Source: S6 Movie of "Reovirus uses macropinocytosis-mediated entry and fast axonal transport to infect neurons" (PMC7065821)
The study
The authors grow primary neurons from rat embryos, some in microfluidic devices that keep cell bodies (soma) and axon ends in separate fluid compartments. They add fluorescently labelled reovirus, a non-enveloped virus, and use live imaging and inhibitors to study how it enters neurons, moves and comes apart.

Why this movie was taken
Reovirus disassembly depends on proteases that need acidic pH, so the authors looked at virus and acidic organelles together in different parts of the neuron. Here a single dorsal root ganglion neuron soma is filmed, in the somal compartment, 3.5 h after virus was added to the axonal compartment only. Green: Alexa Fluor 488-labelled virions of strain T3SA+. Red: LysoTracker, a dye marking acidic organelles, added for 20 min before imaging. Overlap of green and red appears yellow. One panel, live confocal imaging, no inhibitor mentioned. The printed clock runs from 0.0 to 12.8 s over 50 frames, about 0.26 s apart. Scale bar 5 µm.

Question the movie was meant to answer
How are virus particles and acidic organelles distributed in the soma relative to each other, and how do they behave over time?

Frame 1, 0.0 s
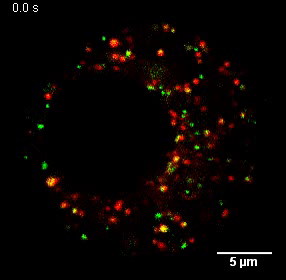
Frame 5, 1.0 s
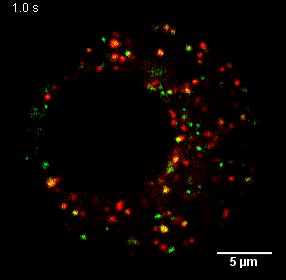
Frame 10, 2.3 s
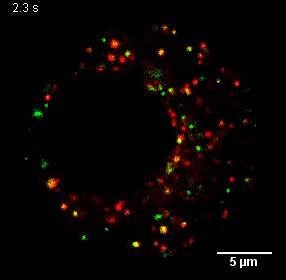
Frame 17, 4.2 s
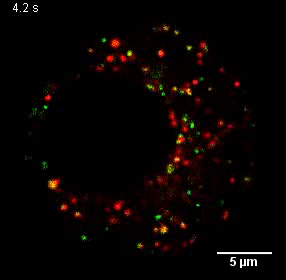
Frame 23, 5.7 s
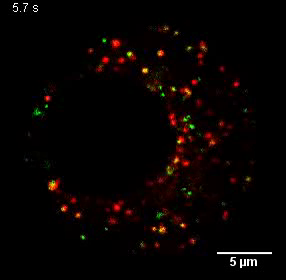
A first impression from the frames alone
A diffuse, virus-labelled patch about 2 µm across persists among sharp virus puncta. Seen: virus label fills a hazy patch about 2 µm wide with weak LysoTracker. The patch keeps its place throughout and dims mainly in the virus channel. Sharp virus and acidic puncta line the margin facing the nucleus. The notes do not explain it, and a single reovirus particle (about 80 nm) should give a compact spot. Inference: it could be an out-of-focus virus-rich organelle, a large compartment holding dispersed or released labelled capsid protein, a dense vesicle cluster, or autofluorescent material such as lipofuscin. Dispersed capsid label would be the most interesting reading because it would mark a site of disassembly, but blur is simplest.

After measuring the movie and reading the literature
Hazy virus-labelled patch is probably out-of-focus organelles
In the one neuron filmed, a faint green haze about 1 µm across at half height sits beside the nucleus for the whole movie; four other virus spots in the same cell also spread into haze as they dim, so blur from organelles above or below the plane is the likeliest but untested cause.

Reovirus loses its outer shell in acidic organelles, so a smooth cloud of virus label in the cell body could be released shell protein. The test that would settle it, a z-stack beside an uninfected live soma, was not filmed. What follows concerns one patch in one neuron.

The cloud is there. At the upper right edge of the nucleus lies a green haze about 1 µm wide at half height with a faint skirt to 1.5-2 µm, while nearby virus puncta are 0.22-0.32 µm. It keeps its place to the end. No other window of its shape was both as bright and as smooth, though other clusters came close. It dims by 65% in green and 39% in red. Clipped black and compression exaggerate this, but it persists in the presumed key frames.

Other spots in the same cell offer a comparison. In four of four objects that I picked by hand, the spot widens as it dims, to 0.77-0.89 µm, and the patch follows the same rule at 0.72-0.91 µm. One begins as haze, becomes sharp within two seconds and dissolves again. Objects crossing the focal plane would do this, and the Methods describe a single thin section. Faint hazy green spots also occur in cortical neurons and an axon bundle.

Three measurements speak against a simple blurred spot. The patch was sharp in none of 50 frames. Its area above half height, 0.48-1.17 µm², exceeds the 0.60 µm² maximum of the comparison objects. An automatic census found only one marginal case of haze turning sharp in 61 isolated tracks, although it also missed the clear examples. So a single blurred particle will not do. One large virus-rich organelle, or several together, is needed. The paper reports that many transported puncta hold two or more particles, and another group saw virions coalesce into large puncta.

Dispersed capsid protein has no specific evidence. LysoTracker over the patch is weak and may come from neighbours, and flicker shows nothing unlike a sharp punctum. Autofluorescence is untested: the no-virus panel is a fixed cell in a far-red channel.

The paper does not mention the haze in the passages or figures I read; it scored puncta. My judgement, an inference, is 60% for out-of-focus organelles, 17% for an in-plane vesicle cluster and 10% for dispersed capsid.

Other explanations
1. Cluster of small vesicles in the plane, unresolved or moving (about 17%). For: two lobes hinted in frames 2-3; larger area than the blurred comparison objects. Against: flicker lag-1 correlation -0.18, like a sharp punctum (-0.16); compression makes this weak.
2. Large compartment with dispersed or released labelled capsid (about 10%). For: size, smoothness, and 0 of 50 frames in focus. Against: red is weak where an acidic site should be strong, though LysoTracker is not calibrated; no capsid/core double label in live cells. Untested.
3. Autofluorescence such as lipofuscin (about 10%). For: broad, stationary, fading. Against: embryonic neurons should hold little, and the far-red dye channel should see little of it (established knowledge). The no-virus cell in Fig 7E is black in the virion channel, but that is Alexa 647 in fixed cells, so it does not test this. Untested.
4. Compression artefact alone (about 3%). Against: present in frame 1 and all five presumed key frames; outline does not follow the 16-px grid.

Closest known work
Nearest opened: PMC7065821 (source; passages and figures). Same cells and label; multi-particle vesicles and acidic puncta in soma. No haze mentioned.
PMC8906592 (opened in passages): Alexa 647 reovirus in live HBMECs; a few virions coalesce into large fluorescent puncta, then nearly all puncta move to the perinuclear region. Same: virus-rich perinuclear compartments. Differs: endothelial cells, no LysoTracker haze in the passages read.
PMC6256031 (opened in passages): quantum-dot fish reovirus; LysoTracker colocalization 10 to 49% over 30-90 min. Differs: fish cells, single particles.
PMC8510433 and PMC8942271: titles and abstract openings only, not opened.
Left as new: only the note that this movie contains one hazy patch; no new biology is shown.

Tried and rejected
Flicker test for particles moving inside the patch: same as a sharp punctum, limited by compression.
Dimming as dye release or quenching: not accepted, since red and whole-cell green also fall and clipping exaggerates faint losses.
Half-maximum area match to comparison objects: failed twice, counted against a single blurred point.
Automatic census of haze-to-sharp tracks: 1 of 61 isolated tracks, marginal, and it missed the examples seen by eye, so uninformative.
Red-green pixel correlation: not done, red is too blocky.
S5 bottom-edge green block: compression artefact.
Search for blur mistaken for capsid release: nothing relevant.

